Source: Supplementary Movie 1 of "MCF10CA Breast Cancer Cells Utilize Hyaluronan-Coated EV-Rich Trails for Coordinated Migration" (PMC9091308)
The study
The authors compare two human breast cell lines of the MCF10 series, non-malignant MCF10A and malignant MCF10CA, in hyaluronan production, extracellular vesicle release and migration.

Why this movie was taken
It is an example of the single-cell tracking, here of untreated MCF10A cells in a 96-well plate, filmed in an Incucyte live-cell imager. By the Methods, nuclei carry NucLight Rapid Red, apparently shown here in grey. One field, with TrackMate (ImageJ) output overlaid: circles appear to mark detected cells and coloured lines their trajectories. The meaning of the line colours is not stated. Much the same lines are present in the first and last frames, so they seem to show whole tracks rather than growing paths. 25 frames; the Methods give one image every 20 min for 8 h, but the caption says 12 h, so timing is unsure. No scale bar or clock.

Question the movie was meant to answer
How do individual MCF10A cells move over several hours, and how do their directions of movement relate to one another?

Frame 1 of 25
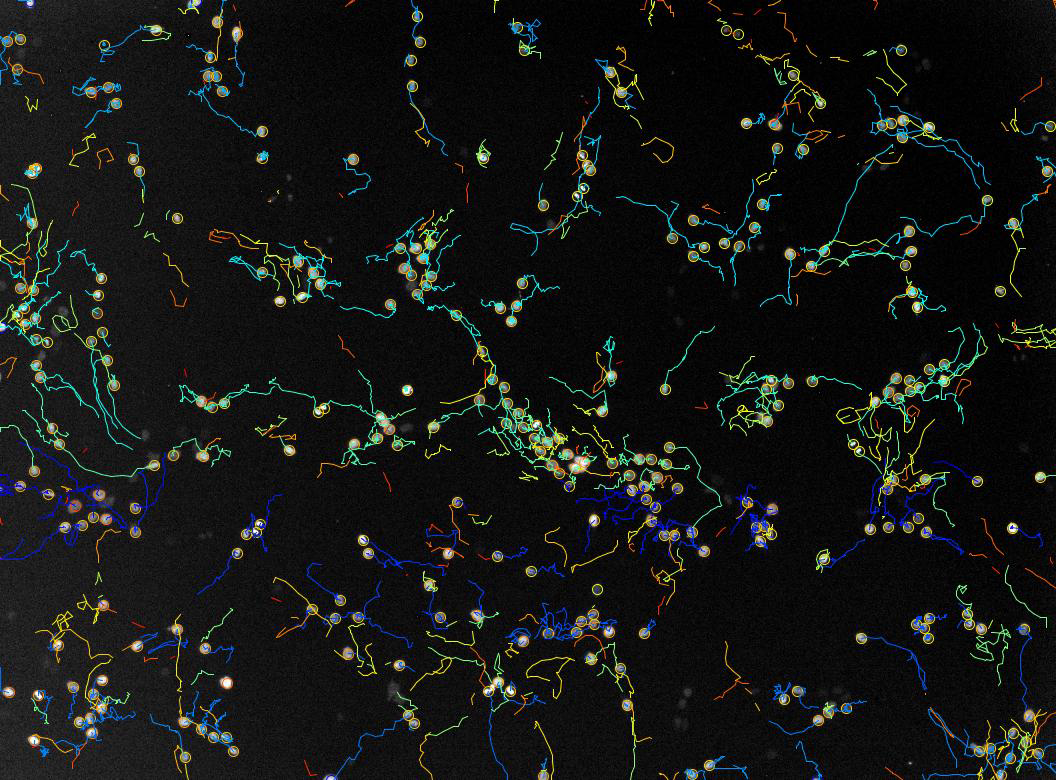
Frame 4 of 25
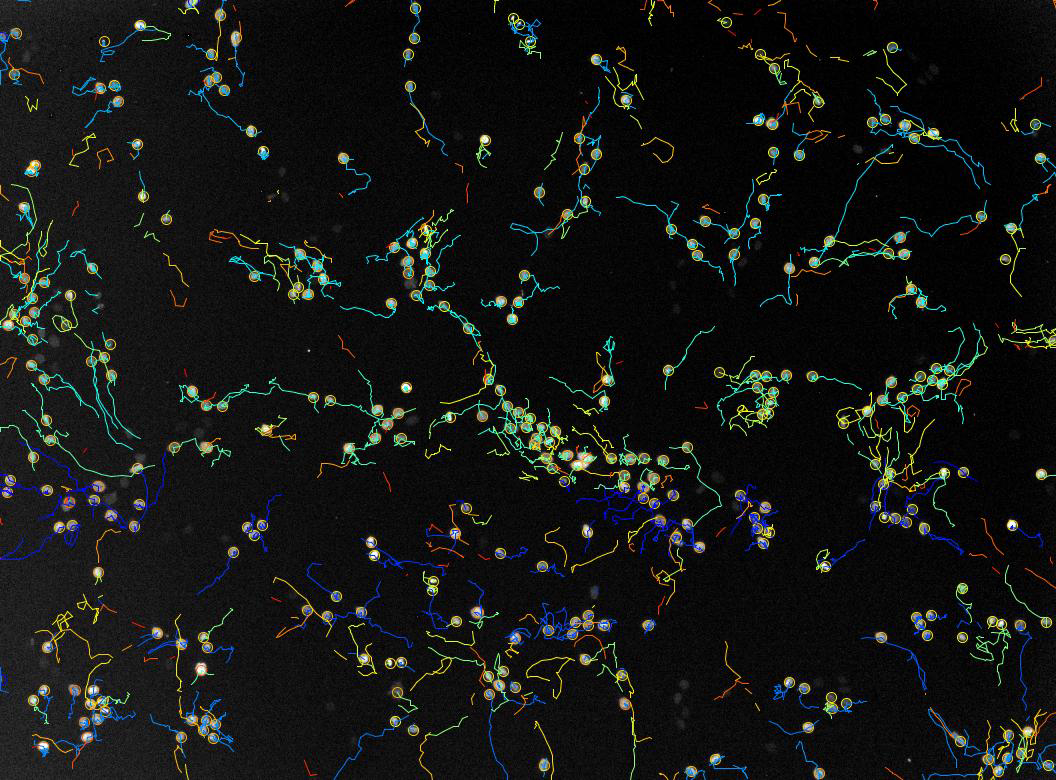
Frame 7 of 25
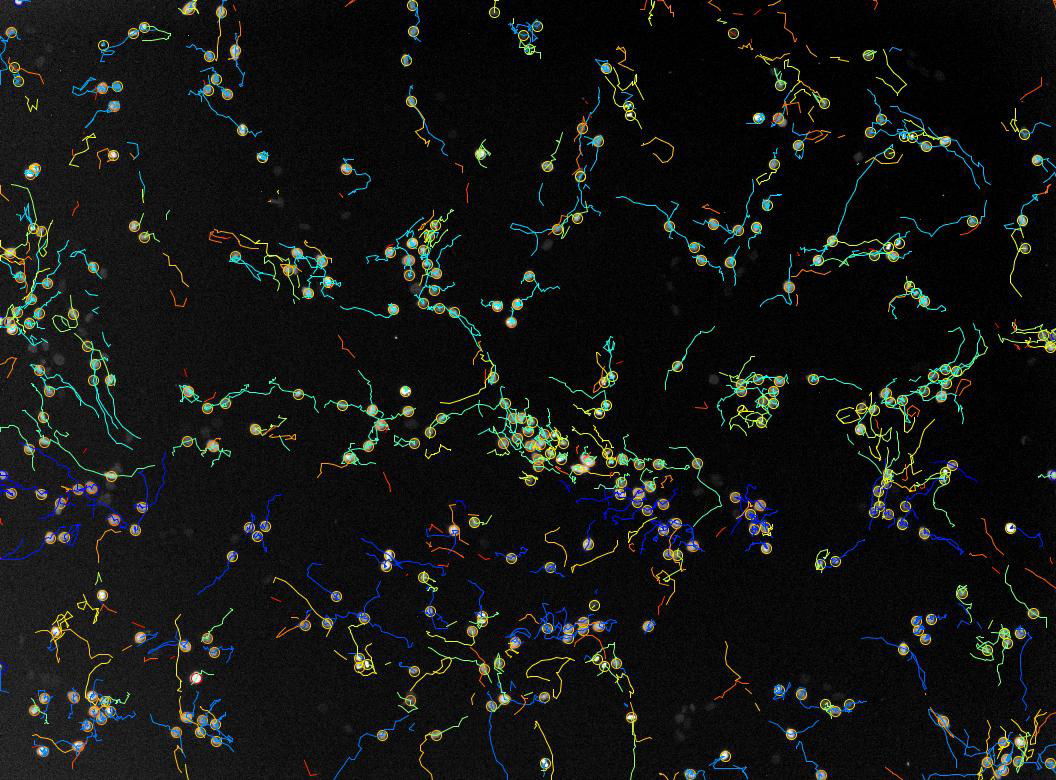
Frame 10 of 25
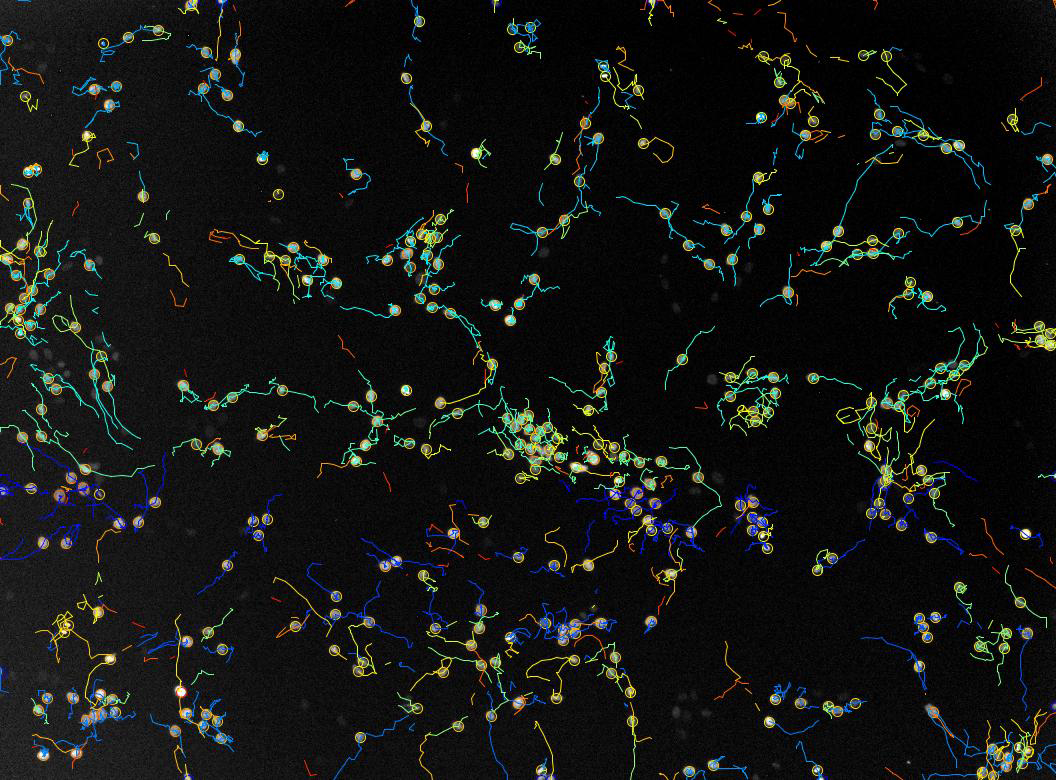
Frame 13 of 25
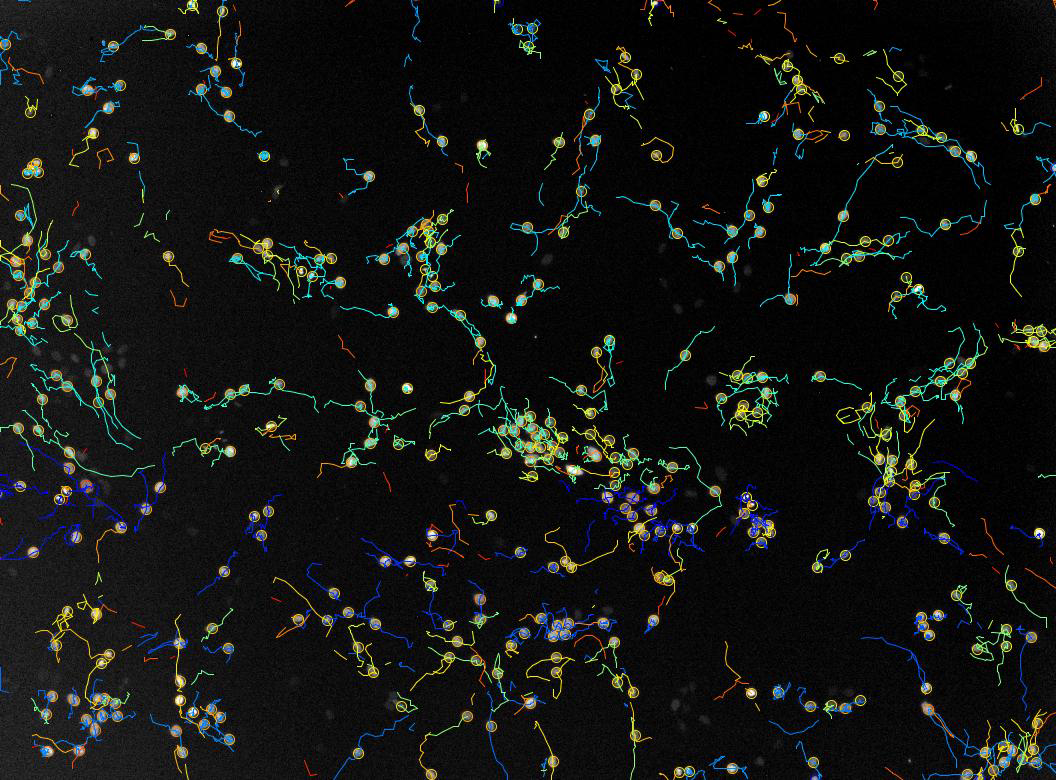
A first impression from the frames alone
A co-migrating touching pair pivots, separates and then divides almost in synchrony. Seen: two bright nuclei start one above the other, shift together toward the band's underside, pivot until side by side (about frames 7-10), then drift apart over many frames. The right one condenses at about frame 21 and is a pair by frame 22. The left one is compact at frame 22 and a pair at frame 23. The slow separation makes the binucleate cell proposed in note 2 unlikely. Known: sister cells often have correlated cycle lengths. Inference: these may be sisters born before filming that stayed attached, travelled as a unit and kept cell-cycle timing within about one frame. They contrast with the sisters that leave in opposite directions, so sister attachment may vary between lineages. Another pair is dividing close by, so the right cell's identity in frames 17-20 needs checking.

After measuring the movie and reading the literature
Touching cell pair parts, then divides nearly together
One pair of touching breast cells moved together, pivoted, drifted apart and divided one frame apart; whether they were sisters is unknown, and other close pairs in the film were not synchronised more often than chance would give.

What cannot be said comes first. The birth of these two cells was not filmed and no adhesion marker was imaged, so the sister and attachment claims are untested. The one test that could be run here, whether other touching cells also divide together, gave no support beyond chance: among 4 linked pairs of dividing cells with at least three frames of close contact, offsets were 1, 2, 11 and 12 frames, and only the reported pair fell within one frame (random dividing pairs 12%). Four pairs are too few to argue either way.

What is seen is solid, for one pair. Two bright nuclei at the lower left of the central band start 14 px apart, share direction in 6 of 6 steps, turn about 110 degrees around each other, and part from about frame 12, reaching 47 px by frame 21. The right cell is a plate at frame 21 and two nuclei at 22; the left is compact at 22 and two nuclei at 23. The daughters of the neighbouring frame-17 division remain separate from the right cell, so its identity holds. Two separate mitoses at a distance rule out a binucleate cell. After frame 7 the cells no longer move as a unit: the right one advances while the left nearly stays put.

Sisterhood is plausible, at about 50%. The pair is isolated, and sisters often have similar cycle lengths in other lines. I infer a 2-4% chance of the left cell dividing within one frame of the right by luck. But 56 close pairs were present at frame 1, so roughly 0.3-0.8 coincidence per field is expected, and this pair was noticed because it was synchronous. Chance neighbours get about 45%. Nearby divisions are not significantly synchronised (within 60 px: 8 against 5.2, p=0.14), two crowded near-neighbour pairs also divided one frame apart, and an adjacent pair divided ten frames apart.

Filmed births speak against easy long contact: only 7 of 37 sister pairs were within 20 px after eight frames, and 3 of 37 stayed so throughout. Sister dispersal does vary between these pairs, but nothing links it to division timing.

Video 2 (MCF10CA) gave no second clear case. The source paper analyses displacement angles over all cell pairs; in the passages and figures read it does not treat sisters or division timing. The nearest opened work is the lineage study with a sister correlation of 0.73. This is one unproven example of a known kind. A longer recording with filmed births, or the annotated MCF10A lineages, would decide it.

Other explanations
1. Unrelated neighbours that met and divided close in time by chance, about 45%. For: 56 mutual nearest pairs lie within 20 px at frame 1, so about 0.3-0.8 such coincidence per field is expected (inference). Divisions near each other are not significantly synchronised: within 60 px 8 against 5.2 expected, p=0.14; within 40 px 3 against 2.45, p=0.45; within 100 px 13 against 10.7, p=0.27. Two other near neighbours in crowded areas also divide 1 frame apart, without sustained contact: (426,230)/(426,260) at frames 5/6 and (324,260)/(310,276) at 12/13. Against: this pair's isolation and early shared motion.
2. Local cue or field-wide wave, about 4%. For: curated divisions bunch slightly at frames 23-25 (7, 2, 5). Against: no significant clustering; adjacent cells (355,461) and (341,463) divide 10 frames apart.
3. Binucleate cell, <1%. Against: 47 px apart, two separate mitoses.
4. Swapped identity or neighbour's daughter, <1%. Against: continuous panels and two detectors.

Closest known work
Nearest: PMC6299096 (opened in passages): colon cancer lineages, sister inter-mitotic correlation 0.73 in 80 pairs; similar sister fates not explained by proximity. Same: sister-like division timing. Differs: filmed births, other cell line, no pair-motion analysis in the passages read.
PMC7018508 (opened in passages): states that sister cycle lengths are similar across many cell types.
PMC5702049 (opened in passages): in intestinal organoids 70% of sisters remain neighbours, 30% separate. Same: attachment varies between sister pairs. Differs: tissue, no division timing in the passages read.
PMC13251996 (opened in passages): annotated MCF10A lineage dataset; no sister-timing result in the passages read, usable for the test.
PMC9613772, PMC11150372: search listing only.
Left as new: only this single MCF10A example, with kinship unproven.

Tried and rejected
The ring detector lost the pair where lines cross or cells stand still; replaced by hand positions and a blob detector. Automatic division calls (397; 87 filtered) mixed true and false events and missed or dropped two known cases; 62 were kept by eye plus those 2, so 64 is a minimum. Non-exclusive back-tracks merged cells (minimum separations 0), so the close-pair count was redone with exclusive linking: median backward length was only 9.5 frames, so contacts are undercounted, and I checked the other close pairs only in small panels. Of the 12 most isolated pairs at frame 1 (third nucleus over 30 px away), only this one was seen to divide together; most others left the fixed crop or did not visibly divide, so 1 of 12 is not a rate. Video 2 division candidates include clear false positives.

